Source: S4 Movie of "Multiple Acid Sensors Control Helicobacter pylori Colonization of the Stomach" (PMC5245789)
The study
The authors film live, swimming H. pylori while a fine micropipette releases a tiny amount of test solution, making a microscopic chemical gradient. They compare wild-type bacteria with mutants lacking chemoreceptors, and also study infection in mice.

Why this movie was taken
It tests small changes in hydrogen ion concentration. Both panels show wild-type H. pylori (strain PMSS1) in Brucella broth with 10% serum, pH 6.7, at 37°C, under phase contrast (32x objective, no fluorescent marker). The micropipette holds 1 M phosphate buffer: pH 6.5 in the left panel (labelled +110 nM [H+] relative to the medium) and pH 7.1 in the right panel (labelled -120 nM; the caption says about -115 nM). The micropipette comes in from the left of each field; time zero is its entry, and flow is about 0.37 picolitres per minute. The clock at lower right runs from -10 s to about 30 s. Many file frames are repeats. No scale bar.

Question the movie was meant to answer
Does the number, position or swimming of the bacteria change after the micropipette enters, when, and does it differ between the two buffers?

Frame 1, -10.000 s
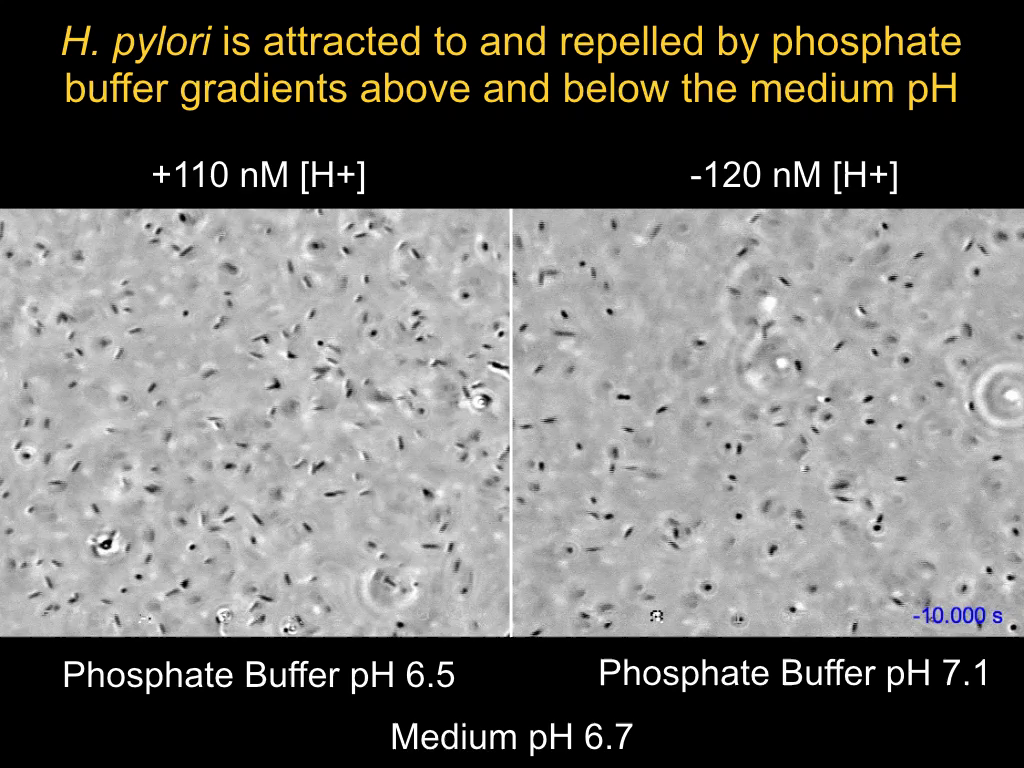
Each small dark rod is a live *H. pylori* cell, a swimmer driven by a bundle of sheathed flagella at one pole. From other work, chemoreceptors (TlpA to TlpD) signal through the kinase CheA to CheY, which controls flagellar rotation. A cell that senses worsening conditions reverses more often, while improving conditions prolong its runs, so the population drifts without any cell steering directly. Acid is a known repellent, useful to a bacterium that must leave the stomach lumen for the near-neutral mucus by the epithelium. Here the pipette will test whether a shift of only about 0.1 µM H+ is enough: pH 6.5 buffer should repel and pH 7.1 buffer attract. Both carry 1 M phosphate, so opposite responses would argue against phosphate or osmolarity alone as the cause.

Ten seconds before entry, the cells experience no imposed gradient. They are spread through both fields and point in all directions, with no cluster or cleared zone; dots are probably cells seen end-on, and blurred ones lie out of focus. Comb-edged outlines, likely from interlaced capture of moving cells, suggest active swimming, though one frame cannot prove it. The pH 6.5 field starts more crowded, so each population must be compared with its own baseline.

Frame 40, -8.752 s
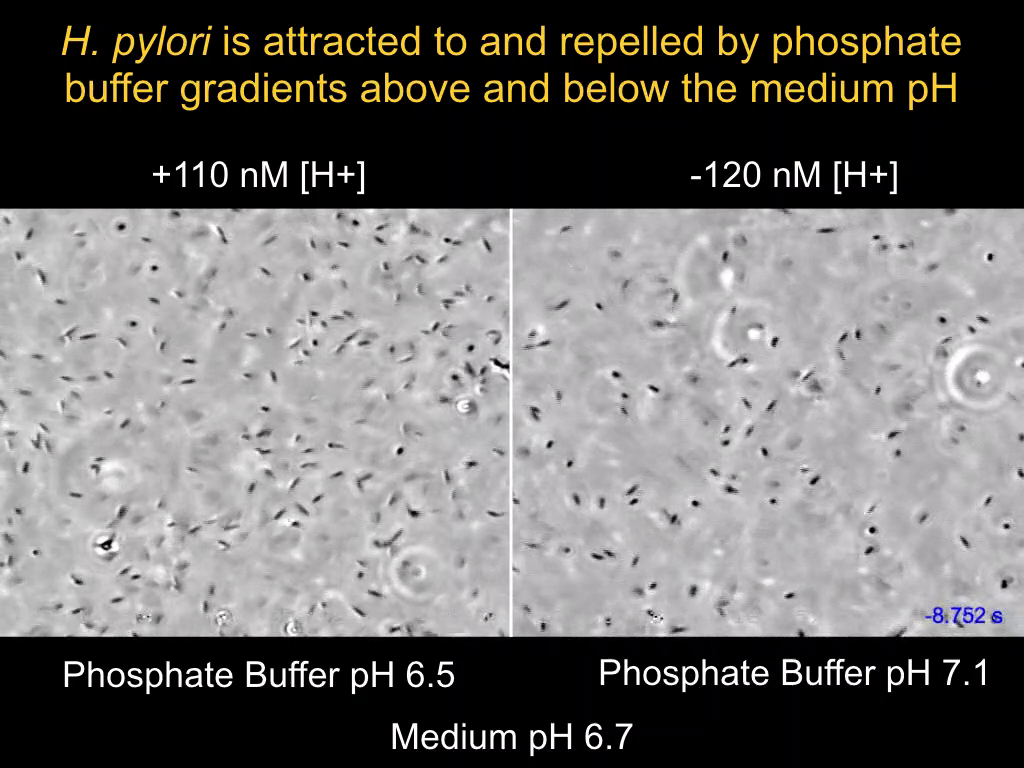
The *H. pylori* cells are swimming vigorously in both fields, which confirms the motility that the first frame could only suggest. Many can be followed over tenths of a second. In the pH 6.5 field a typical moving cell advances six to seven body lengths per second; in the pH 7.1 field, slow cells and dots mix with fast swimmers that reach about 15. Large out-of-focus particles in the pH 7.1 field cover only about two, so flagellar thrust rather than bulk flow must move the cells. One dot-like cell there barely shifts throughout and is probably stuck to the glass.

Despite this constant exchange, neither population gathers or clears, as expected without an imposed gradient: runs and reversals point in all directions and cancel out. Most cells leave focus too soon for reversals to be counted reliably. CheA–CheY signalling is presumably at its baseline, and fast swimming means a later bias in run length could redistribute cells within seconds. The slow particle drift in the pH 7.1 field heads partly toward the pipette's entry side, so real attraction must exceed it.

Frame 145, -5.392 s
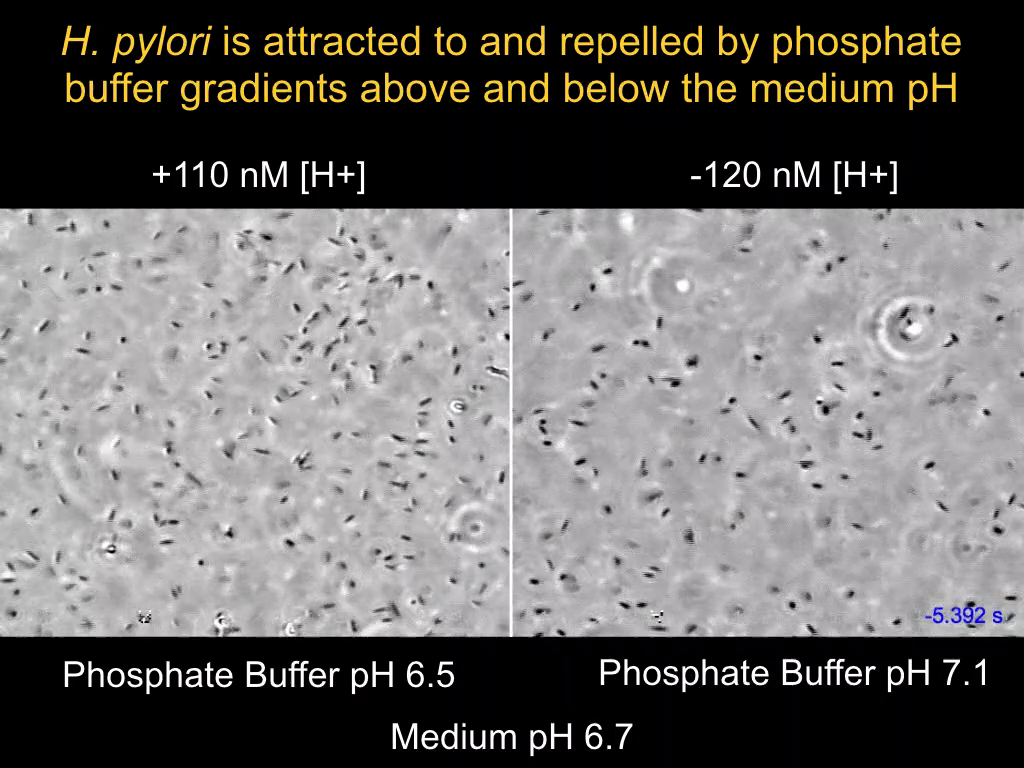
The *H. pylori* populations remain in their pre-stimulus state: cells keep exchanging places without gathering or clearing in either field, and the visible number in each stays within a few per cent of where it began. Loose knots of cells, such as those on the far side of the pH 6.5 field, form against a changing background and look no larger than crowding by chance. With no imposed gradient, runs and reversals presumably still cancel out, with CheA–CheY signalling near its resting level.

The fluid, however, flows differently around the two populations. Large particles in the pH 7.1 field move together toward the pipette's entry side at about two body lengths per second, while one in the pH 6.5 field moves away from it at between one and two. Objects attached to the glass stay put, so the stage is not moving. Each flow points the way its predicted response would, so it could imitate directed movement of single cells. A steady flow through an evenly populated field replaces about as many cells as it removes, so it would not easily make a dense cluster or an empty zone around the tip.

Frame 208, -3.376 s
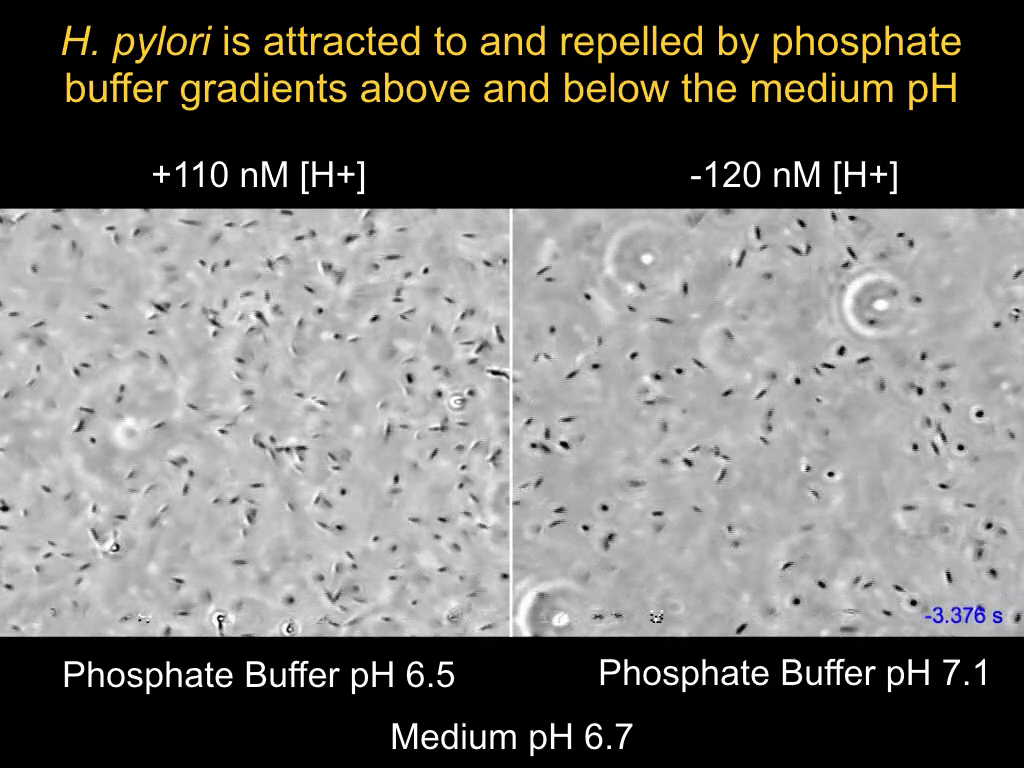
The *H. pylori* cells still behave as unstimulated swimmers, with fast exchange in every direction and no lasting gathering or clearing in either field. The loose knot on the far side of the pH 6.5 field has dispersed within two seconds, supporting chance crowding over attraction.

The fluid keeps its separate drifts. Three large particles in the pH 7.1 field move together toward the pipette's entry side. In the pH 6.5 field, a second particle also moves away from that side, though more slowly, so the flow there no longer rests on one object. Both drifts also have a component across that axis. Once buffer is released, drift may skew the plume, spreading it farther into the pH 6.5 field and holding it nearer the tip at pH 7.1.

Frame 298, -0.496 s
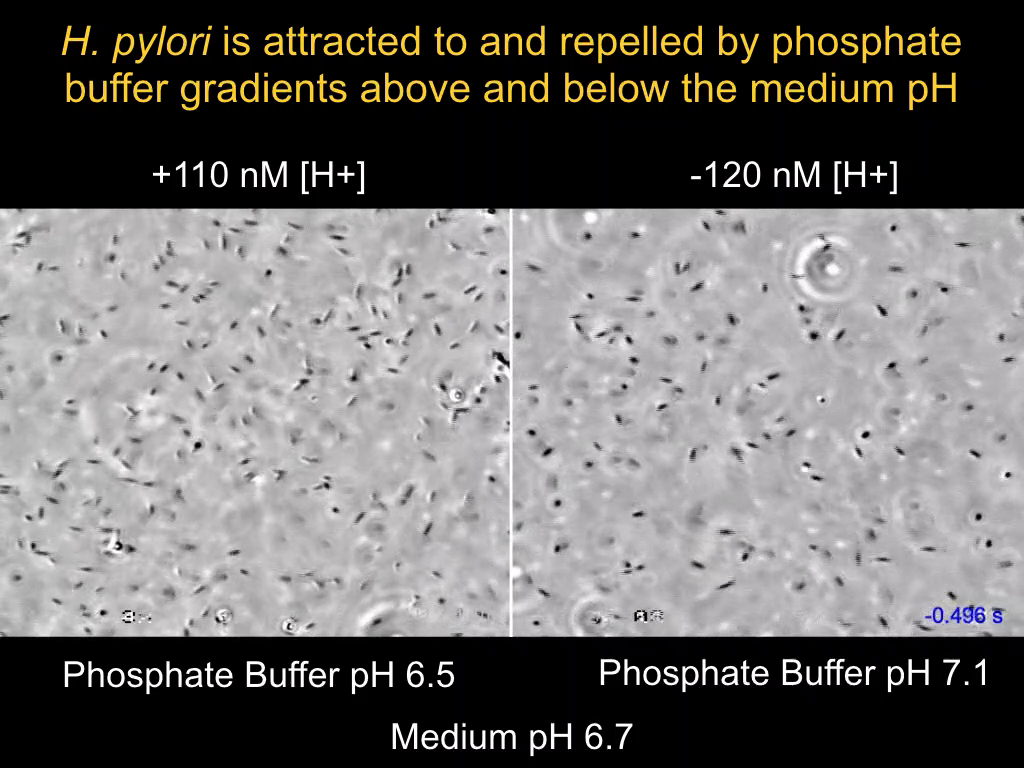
The *H. pylori* populations reach the end of their baseline unchanged. Cells still exchange places and point in all directions, with no lasting cluster or cleared zone in either field and no pipette yet visible.

In the pH 7.1 field, a loose group now lies toward the pipette's entry side. Because it precedes entry, it most likely reflects random swimming, so real attraction must produce a denser group that persists. A dark rod at the far edge of the pH 6.5 field stays in place and changes mainly its tilt, probably a cell held on the glass; such cells cannot report a redistribution.

Both fluid drifts continue at about their earlier pace and direction, so each plume will enter moving fluid. Resting CheA–CheY signalling, though not measured here, fits this unbiased exchange.

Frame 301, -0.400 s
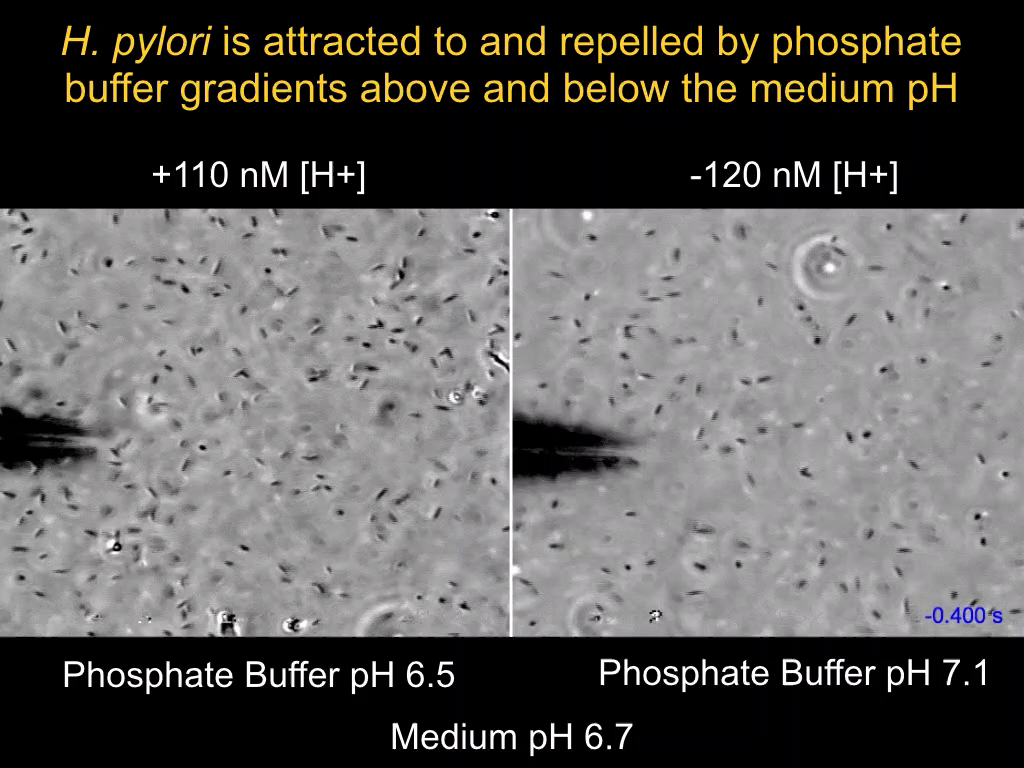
The *H. pylori* cells now have a possible chemical source beside them, but neither population has visibly responded. The micropipette appears in both fields between two frames only about a tenth of a second apart, slightly before the labelled zero, so response delays are best measured from here. Swimmers remain close to the tip at pH 6.5, with no cleared halo, and no cluster surrounds it at pH 7.1.

That is expected this early. At the stated rate, only about 0.6 femtolitre would leave in a tenth of a second, and cells must sense it, change CheA–CheY signalling and then swim differently before density shifts.

The pipette's dark shadow hides cells on its own side of each field, including part of the loose group seen at pH 7.1, so neither the dark area nor the apparent thinning of that group is a response.

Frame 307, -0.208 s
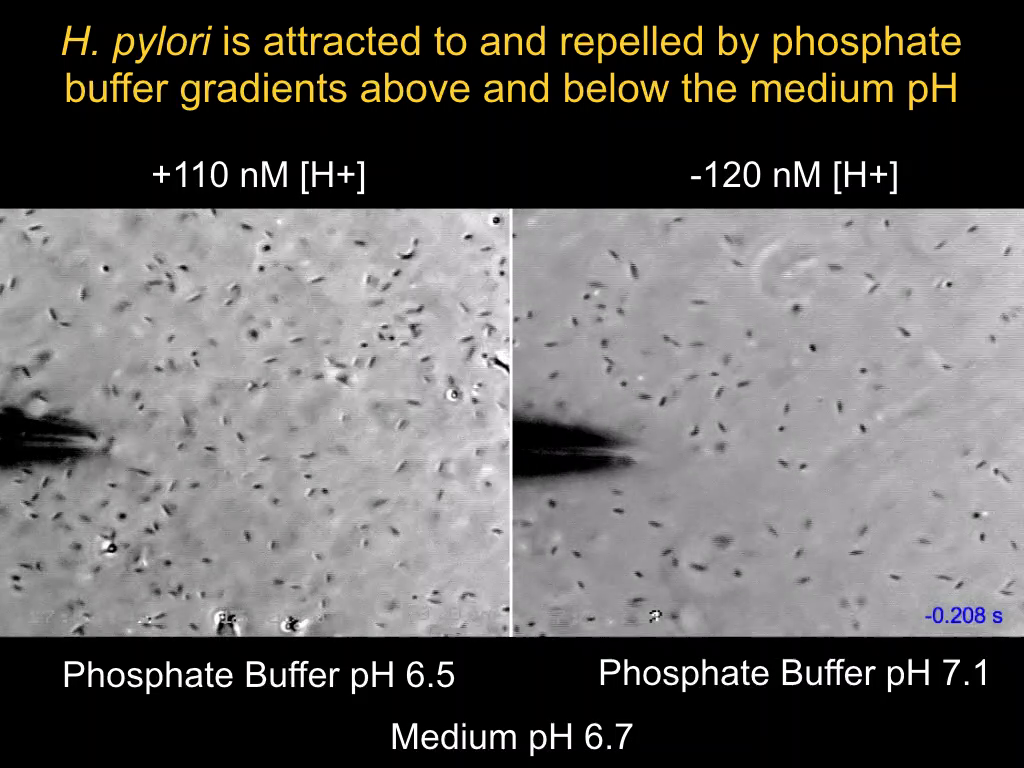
The *H. pylori* cells keep swimming in varied directions, with no sign yet that either population senses its buffer. Over successive tenths of a second, several cells in the pH 6.5 field can be matched: most advance about one body length or less, roughly along their long axis, while a few dots barely shift. That implies up to about ten body lengths per second, several times faster than the earlier fluid drift.

Swimmers still lie close to the pH 6.5 tip, and the cells beside the pH 7.1 tip remain scattered. About 1 femtolitre would have left each pipette since it appeared, and a biased run needs time to redistribute cells.

Faint, blurred features fade together in both separate recordings while sharp cells continue. Such joint fading points to video compression or contrast as the pipette enters rather than biology, so the drop in visible cells in both fields is not repulsion.

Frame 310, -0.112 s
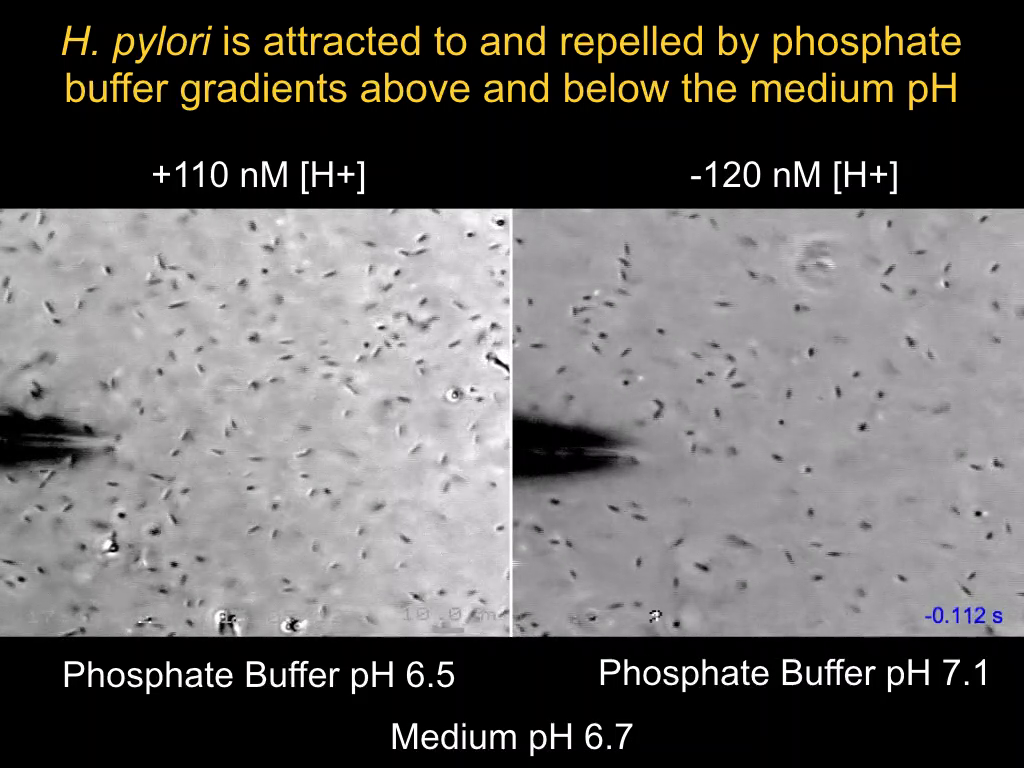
The *H. pylori* cells still swim as they did before the pipette, with no bias toward or away from either tip. In the pH 6.5 field, neighbouring cells that can be matched advance by roughly a body length along their long axes in opposing directions, so this is self-propelled motion rather than flow. Rods remain around the acidic tip. A few cells now lie ahead of the pH 7.1 tip, too few to distinguish from chance crossing.

The chemical signal may nevertheless have reached the nearest cells. Small ions typically diffuse about 25 to 30 µm in the 0.3 s since the pipettes appeared, though little buffer (near 2 femtolitres) would have been released and it dilutes quickly. Any CheA–CheY change would probably be starting only close to the tips.

Both tips appear slightly farther in, so the pipettes are probably still settling, which would explain why the labelled zero comes later.

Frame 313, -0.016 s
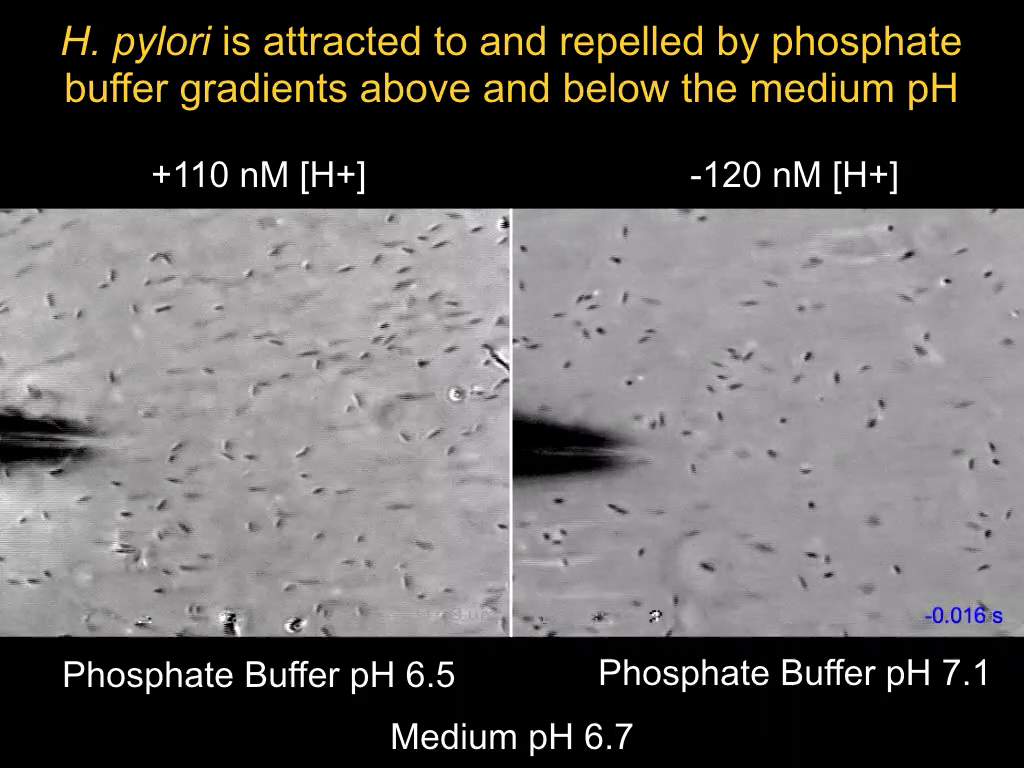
The *H. pylori* cells in the pH 6.5 field are probably being pushed by moving fluid in places, on top of their own swimming. Many rods, especially toward the far side and above the tip's axis, are drawn out into streaks roughly parallel to the pipette, while several just ahead of the tip stay compact. Flagellar thrust of about ten body lengths per second would hardly produce such long, aligned smears. A bright object on the glass beside the tip, steady until now, also jumps about one and a half body lengths away from the entry side, while the tilted rod and ring-like particle at the far edge stay put. The stage is therefore not shaking; most likely the incoming pipette pushes liquid locally, although blending of video frames could exaggerate the streaks.

Fewer cells are visible beside the acidic tip, but numbers also fall elsewhere in that field and at pH 7.1, because faint cells are lost from view. This is not repulsion. Cells at pH 7.1 streak much less, and the few ahead of that tip remain scattered. Entry may also stir the first released buffer, so only a pattern that outlasts this disturbance would indicate CheA–CheY-driven chemotaxis.

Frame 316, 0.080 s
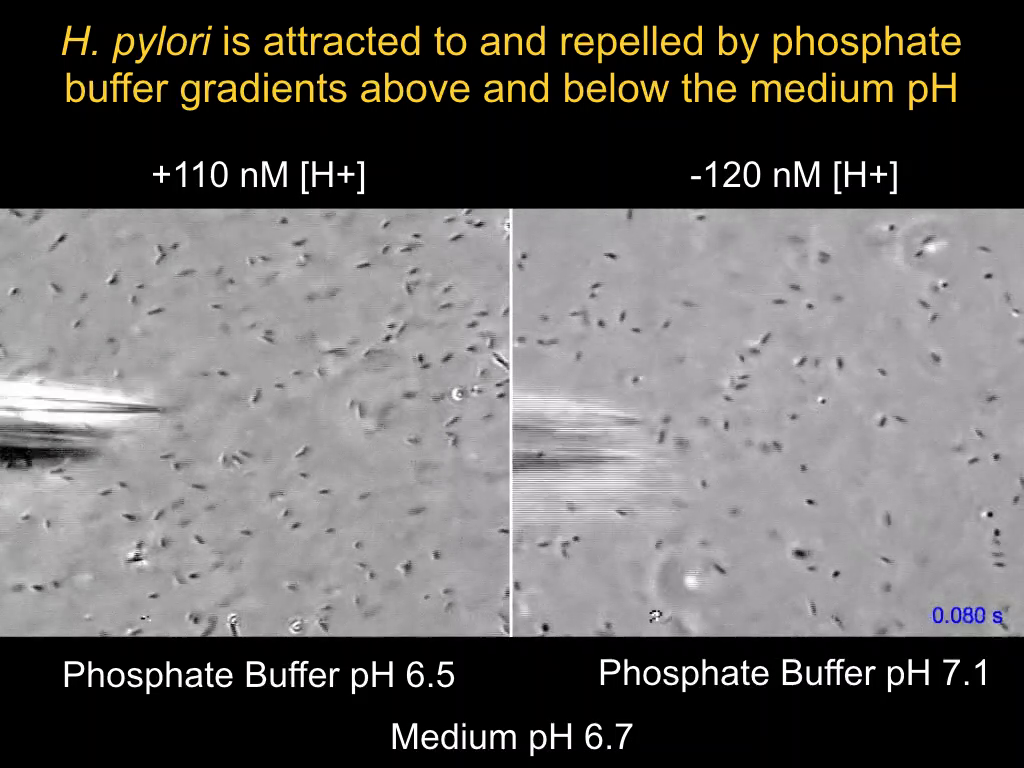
The *H. pylori* cells in the pH 6.5 field are again mainly compact rods, so whatever streaked them lasted no more than about a tenth of a second. A brief, local push of liquid from the entering pipette still fits: several cells ahead of the tip kept nearly the same places and angles, while the bright object on the glass beside the pipette moved on by about another body length. Frame blending remains possible for the streaks, but not for a displaced object.

Neither population has redistributed. The acidic tip now reaches several body lengths farther in, partly because it is better focused, so the sparse patch beside it is not yet repulsion. At pH 7.1 the comb-edged pipette is probably still moving. A few rods persist just ahead of that tip and others lie alongside it, but no denser group has formed.

The source is still shifting, so any CheA–CheY response would be at its earliest stage, and a stable gradient has probably not yet formed.

